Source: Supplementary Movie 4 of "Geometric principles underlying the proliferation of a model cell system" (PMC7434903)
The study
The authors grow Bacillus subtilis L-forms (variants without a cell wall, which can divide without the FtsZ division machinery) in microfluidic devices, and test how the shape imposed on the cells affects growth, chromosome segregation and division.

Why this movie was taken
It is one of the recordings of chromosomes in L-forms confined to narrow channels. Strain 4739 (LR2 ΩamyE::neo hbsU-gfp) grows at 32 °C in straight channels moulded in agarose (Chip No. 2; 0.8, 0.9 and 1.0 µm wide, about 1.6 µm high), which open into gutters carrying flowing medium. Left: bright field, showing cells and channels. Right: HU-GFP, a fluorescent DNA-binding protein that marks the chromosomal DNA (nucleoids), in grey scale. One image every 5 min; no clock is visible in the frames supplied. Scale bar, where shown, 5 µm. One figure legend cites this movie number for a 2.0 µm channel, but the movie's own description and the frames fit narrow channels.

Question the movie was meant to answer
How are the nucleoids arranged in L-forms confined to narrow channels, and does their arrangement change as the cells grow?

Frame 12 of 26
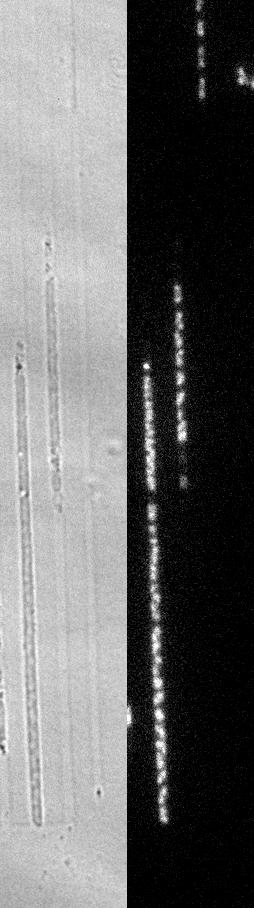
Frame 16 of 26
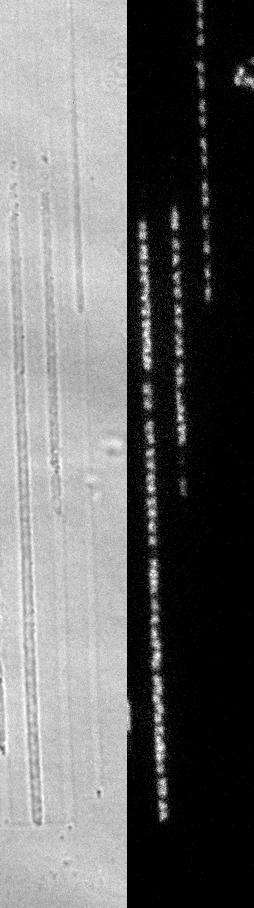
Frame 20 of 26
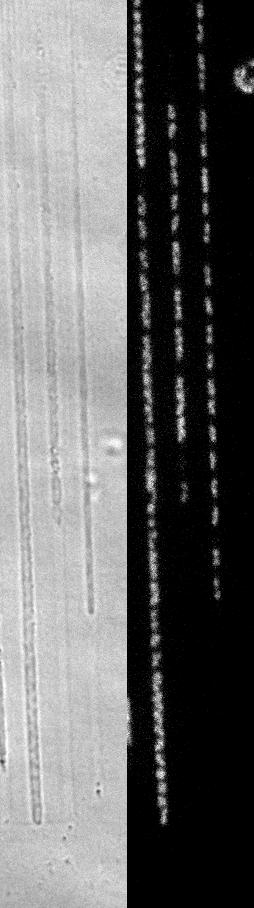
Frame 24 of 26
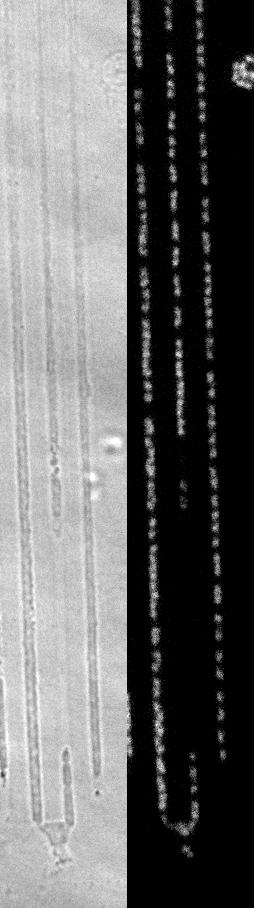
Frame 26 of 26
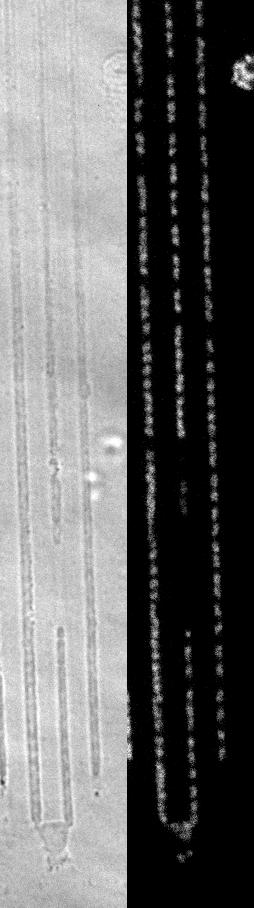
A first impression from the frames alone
Sister nucleoids even out their spacing after the tip has stopped. Seen: in the close-ups of frame 22 the nucleoids near the tip lie in uneven pairs, with short gaps within pairs and wider gaps between them. By frames 24-26 the same stretch is a much more regular series of beads, although the tip has barely moved. Established knowledge: bacteria have active segregation, and polymer exclusion in a tube can also push chromosomes apart. Inference: uniform stretching would preserve the ratio of short to long gaps, so equalisation points to segregation or mutual repulsion that does not need local elongation. It offers a way to separate chromosome movement from growth, which are confounded earlier in the movie.

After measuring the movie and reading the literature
Sister chromosomes even out as tube stops lengthening
In one wall-less bacterium growing along a narrow channel, freshly split chromosome pairs were already spreading into an even row while the tip slowed, and went on doing so weakly for about one more five-minute step after that stretch had stopped lengthening, though it was still getting wider.

The tests that would show cause - a second blocked filament, SMC or ParB/Soj mutants, blocked replication or growth - cannot be run on this material. What follows rests on one filament, 24 nucleoids and two static five-minute intervals.

The third L-form slows and stops short of a fixed debris particle. The first reader saw uneven nucleoid pairs become an even row after the stop. The evening is real, but the timing needs correcting. At frame 22 the tip was still moving; its last nucleoid goes from y = 740 to 752, then holds at 754. For the eight tip nucleoids the between/within gap ratio falls from 2.09 at frame 21 to 1.81, 1.51 and 1.24 at frame 24, then stays near 1.3. The sixteen upstream nucleoids also even out, CV 0.35 to 0.19 over frames 22-25.

I then fixed the pair labels and asked whether short gaps grow and long gaps shrink beyond uniform stretch. While the tip moved (22-23), 10 of 12 and 9 of 10 did so. In the first static interval 9 of 12 and 7 of 10 did (p=0.003); in the second, 7 of 12 and 6 of 10 (p=0.29). The tip segment alone over 23-25 is not significant (p=0.14). Neighbouring gaps are linked, so all these p values are optimistic. A spectral measure agrees that most pairing was lost before the stall.

So nucleoids did shift without local lengthening, but modestly, as the tail of a process begun earlier. Channel 2 goes through evening and renewed pairing while its tip advances, so the stall is not needed. Growth was not off either: the bright-field halo separation widened from 10.8 to 12.9 px. Chromosome movement is separated from elongation, not from growth. That pairs are sisters is inferred from splitting blobs; the motor is untested. Movie 6, the one other movie judged testable, shows crowding instead of evening, though its quality is poor, and the static end of channel 1 gives no such trend.

The source paper reports regular rows in this movie and a nucleoid that re-centres faster than elongation; in the figures opened it plots separation against width, not over time. Movement faster than elongation is established for B. subtilis origins and E. coli. This is a small extra case of a known principle.

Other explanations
1. Radial widening or internal cytoplasmic flow after the stall moves the nucleoids: about 10%. For: halo separation rises 10.8->12.9 px in step. Against: evening started before most widening, and the paper finds wider channels separate nucleoids worse. Not excluded.
2. Non-uniform local elongation between sisters: about 6%. For: membrane strain is invisible here. Against: constant span would need matched contraction elsewhere.
3. Fit or resolution artefact, depth overlap, regression to the mean: about 4%. For: doublets poorly resolved at frame 22; residual floor 1-1.4 px. Against: pair labels fixed by position, spectrum needs no peaks, same nucleoids followed.
Pure uniform stretch is disfavoured for frames 23-24 (p=0.003), not for 24-25 (p=0.29).

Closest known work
Nearest: PMC7434903 (source, opened). Same: L-forms in narrow channels resolve nucleoids into regular rows; one nucleoid re-centres faster than elongation. Differs: no gap changes in a multi-nucleoid row at constant length.
PMC12187137 (opened at search terms). Same: states E. coli loci segregate faster than elongation (citing Kuwada et al. 2013) and ascribes nucleoid migration mainly to polysomes, with elongation a late contributor. Differs: walled E. coli, no mechanical stall.
PMC7300352 (opened at search terms). Same: B. subtilis origins move much faster (0.17 µm/min) than length increases (0.011-0.025 µm/min). Differs: walled cells, origins not nucleoid rows.
PMC8242196 (abstract only): review of active and entropic segregation.
Left as new: one L-form row evening slightly over one static interval. Found in no paper I opened.

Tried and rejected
Evening special to the tip: rejected, upstream nucleoids even out too. Stall as trigger: not supported, the strongest change is in frames 22-23 while the tip moved, and channel 2 cycles while moving. A lasting relaxation through frame 26: not supported, 24-25 and 25-26 show no significant evening. Static lower ends of channels 1 and 2 as controls: overlapping nucleoids, no usable trend (channel 1 CV rose from about 0.1 to 0.3-0.4 in frames 19-25). Movie 6: first crop missed the lane, second noisy. Transverse HU-GFP width: about 2.1-2.3 px, no clear step.

